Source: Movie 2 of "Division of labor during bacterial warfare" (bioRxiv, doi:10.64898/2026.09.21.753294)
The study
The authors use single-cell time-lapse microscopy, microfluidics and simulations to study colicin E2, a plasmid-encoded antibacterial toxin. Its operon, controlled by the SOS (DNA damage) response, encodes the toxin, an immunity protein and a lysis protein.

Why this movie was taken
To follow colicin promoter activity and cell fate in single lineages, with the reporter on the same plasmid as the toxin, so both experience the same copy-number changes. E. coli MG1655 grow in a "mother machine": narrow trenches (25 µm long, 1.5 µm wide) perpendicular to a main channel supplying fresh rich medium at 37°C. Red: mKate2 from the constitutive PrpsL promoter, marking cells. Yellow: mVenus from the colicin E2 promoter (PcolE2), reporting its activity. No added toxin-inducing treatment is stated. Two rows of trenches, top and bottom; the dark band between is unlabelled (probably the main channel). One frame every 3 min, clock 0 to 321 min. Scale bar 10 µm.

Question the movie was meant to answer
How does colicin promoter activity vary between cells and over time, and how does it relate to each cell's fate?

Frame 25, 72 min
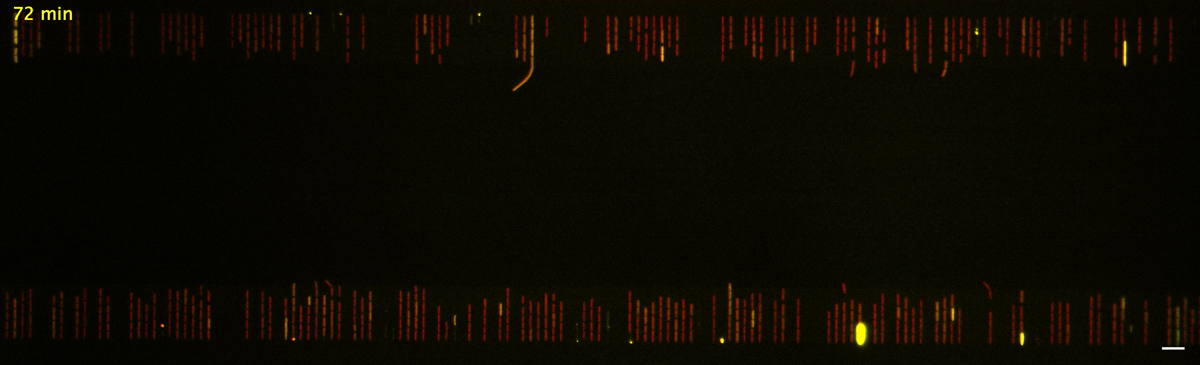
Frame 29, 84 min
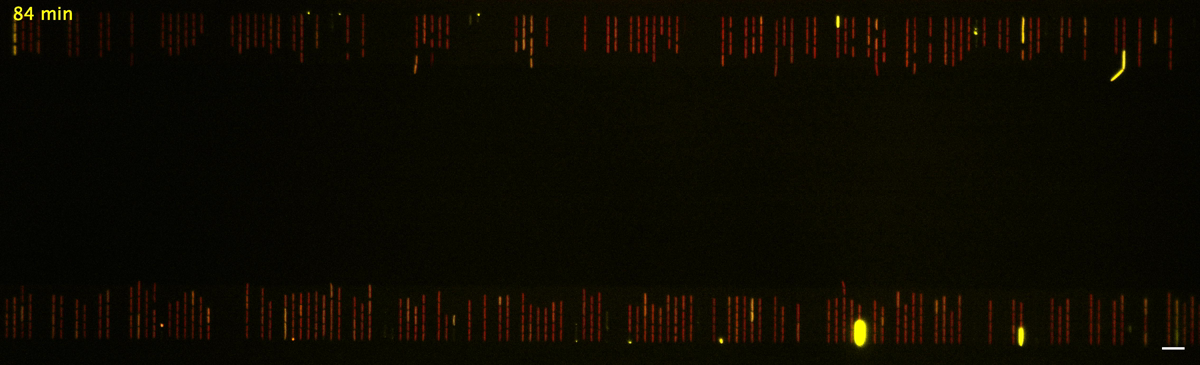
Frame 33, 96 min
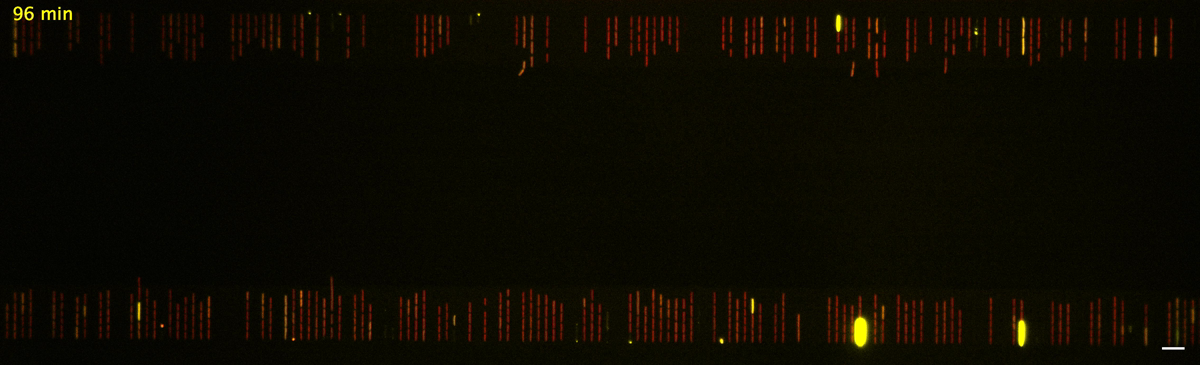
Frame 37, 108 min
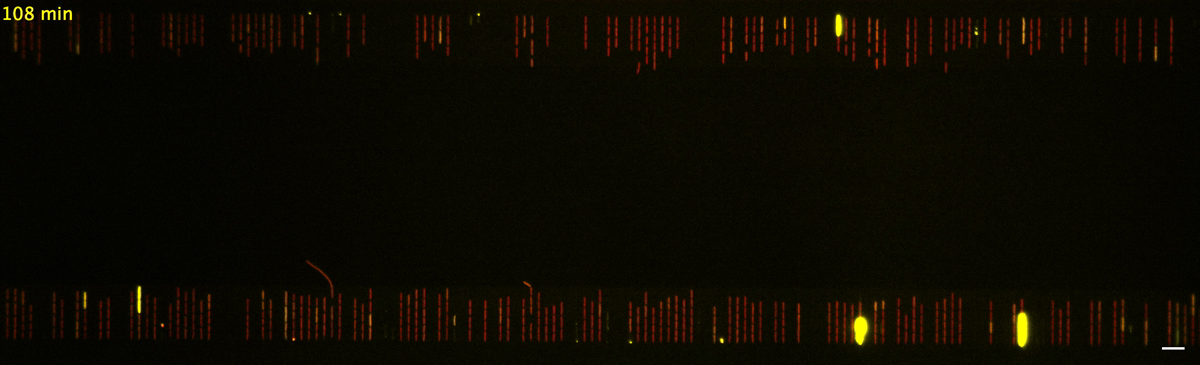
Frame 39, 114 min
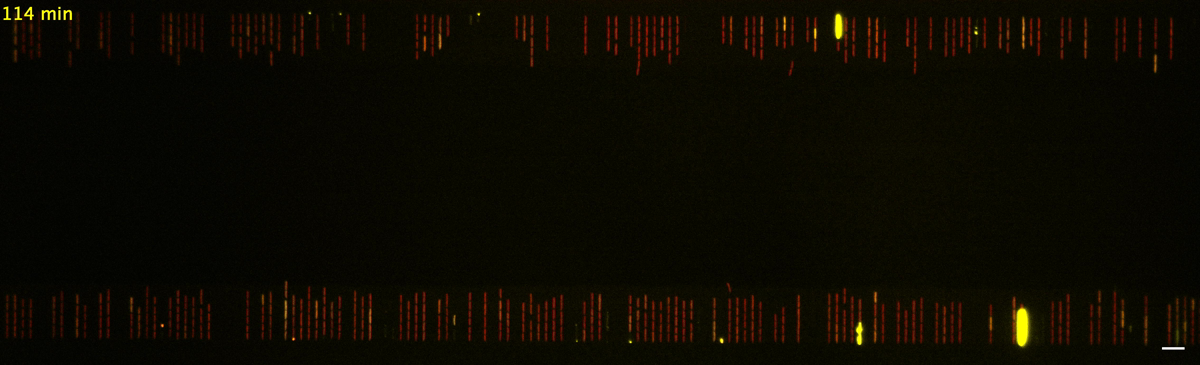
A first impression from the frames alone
The same lineages fire more than once: trenches that induced earlier switch on again one to a few generations later. Seen: matching trench position between close-ups, the trench ~43 µm from the second ghost fires at about 183-230 min and is raised again at 264-291. The ~60 µm trench fires at 198-237 and again at 300-309. The ~53 µm trench makes an intense producer (219-258) that leaves; its previously dim closed-end relatives are raised from about 264 and later send out the moderate filament at 309. The trench beside the ghost is raised at 219-237 and again at 285-321. The ~37 µm trench is raised at 63-84 and 126-153. Inference: a heritable tendency to fire (high plasmid copy number, an unrepaired lesion passed down, partial LexA depletion or a mutation) would explain this better than independent rare SOS accidents. It would mean that sporadic firing hides a subpopulation of primed lineages. The sampled frames limit trench matching, and some second pulses are only moderate.

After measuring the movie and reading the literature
Toxin pulses recur in families, mostly by chance
Toxin-gene pulses do come back in the same bacterial family lines, but across 159 growth trenches about as many lines pulsed twice or more (60) as chance predicts (54-66); only the oldest cell of each trench hints at a weak, unproven memory.

What could not be tested comes first. No movie separates SOS activity from plasmid copy number, so the cause of a repeat pulse is untested. Streaks merge, so sister pairs and the shortest intervals are also untested. And one test came out partly against my reading: mother cells, which stay at the closed end, re-fired 1.6-2.6 times as readily as they first fired under a loose pulse rule. Requiring 15 min of real dimming gave 1.2-2.4 with all intervals including 1, and there was no excess at the highest threshold.

The reader saw five lower-row trenches light up more than once and proposed that some families are primed to fire. The observation holds in 5 of 5: kymographs show separate streaks, for example at 87, 192 and 297 min in one trench. In a mother machine the first firing cell is usually swept out, so a later pulse normally belongs to a relative nearer the closed end. In 4 of 6 gaps the whole trench went dim between pulses. Founder ancestry is inferred from average flow.

Primed families are not supported. The reader's proposed check was run on 159 clean trenches. Sixty fired at least twice, against 60 (54-66) when time-thirds of different trenches were spliced. Later onsets, counted only when the trench was free, were 0.96 of expectation (0.77-1.18), and 0.80-1.00 at other thresholds. The test would detect 10% of families firing five-fold more often with 93% power, but half of them firing two-fold more often with only 24%. A weak difference is therefore open, and the mother-cell result is where one might lie.

The block near the ghosts is partly a matter of selection. At strict thresholds it does look rich (5 of 13 trenches v 23 of 146, p=0.055), at loose ones it does not (8 of 13, p=1.0). It was picked by eye, so I give this little weight. Onsets did not clearly rise after ghost lysis. In Movie 1, 26 of 50 trenches repeated, against 29 (25-33) expected, with one pair of thirds correlating at up to 0.33.

The source paper already holds the ordinary version: exponential off times for this strain (Fig 1K) and a surviving mother of the Movie 1 strain that pulses twice (Fig S1C). The nearest paper opened, PMC5292716, saw reversible switching in colicin lineages. What remains is a bound: in these trenches, repeat firing does not exceed chance overall.

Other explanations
1) Strong heritable primed lineages lasting hours: ~4%. Simulated power (independent pulses plus dead time) is 0.93 for 10% of lineages at 5-fold and 1.0 for 20% at 5-fold; only 0.68 for 20% at 3-fold and 0.24 for 50% at 2-fold. Observed mean correlation -0.023 v null -0.022.
2) Weak memory over one to four generations in the mother line: ~20%. For: the mother ratios above 1, adjacent-third correlations 0.18 and 0.15 at threshold 0.5 (SE 0.08). Against: ratios include 1 once real dimming is required; distant thirds -0.07; trench counts at chance.
3) Special block near the ghosts. At threshold 1.0, 5 of 13 block trenches fired twice v 23 of 146 elsewhere (Fisher p=0.055), and at 1.4 3 of 13 v 10 of 146 (p=0.076); only 7-8% of same-size windows match. At lower thresholds 7 of 13 (p=0.24) and 8 of 13 (p=1.0). The block was chosen for its appearance, so this is weak; ~5%.
4) Recruitment by ghost lysis: ~4%. Onsets in the following 60 min near v far: 0.20 v 0.23, 0.22 v 0.29, 0.18 v 0.32 (threshold 0.7); one of nine comparisons goes the other way (0.22 v 0.18). Trenches within ~17 px of ghosts were excluded, so immediate neighbours are untested.
5) Residual reporter: unlikely for 4 of 6 gaps; not excluded by the trench level for two.
6) Glow: explains only part of x=1013.

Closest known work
Nearest: PMC5292716 (opened). Colicin A, E2 and E7 lineages on agar switch stochastically between expressing and silent, and daughters of expressers go silent and the reverse. Same: repeated, reversible firing within lineages, including E2. Differs: short lineages, agar pads, no comparison of repeat with first firing.
PMC9136515 (opened): mother-machine SOS reporter with low/high state switching rates; induced breaks, no colicin; no repeat-firing comparison in the passages read.
PMC4353708, PMC2994835: search abstracts only, not opened.
Left as new: only a quantified bound, that trench-level repeat firing does not exceed chance in 159 trenches.

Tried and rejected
- Plain Poisson dispersion: variance/mean 0.71-0.92 looks too regular, but simulated dead time alone gives 0.72.
- Pair-lag histogram against a plain permutation showed excess at 120-240 min (30 v 21.5, SD 4; 17 v 11.7, SD 3.2 at threshold 0.7). A null that respects dead time removes it: 29 v 26.4 and 17 v 14.0.
- Onsets while another streak is on: 7 v 72 expected, 3 v 31. This is streak merging, so the shortest intervals and sister pairs cannot be tested here.
- Mother level after a relative's pulse: 0.23-0.24 v mean 0.11 at 105-120 min (SE 0.07-0.09), inconsistent across lags.
- Autocorrelation plateau ~0.1 at long lags persists after dividing by mKate2 (0.11-0.15), while mKate2 itself plateaus at 0.5: a lasting trench difference of unclear origin, possibly illumination or scaling.
- Movie 1 alignment first touched its search limit; redone by sequential tracking (range 6.75 px), same result.
- Not possible here: chromosomal SOS reporter and plasmid copy-number label (not in any of the movies).

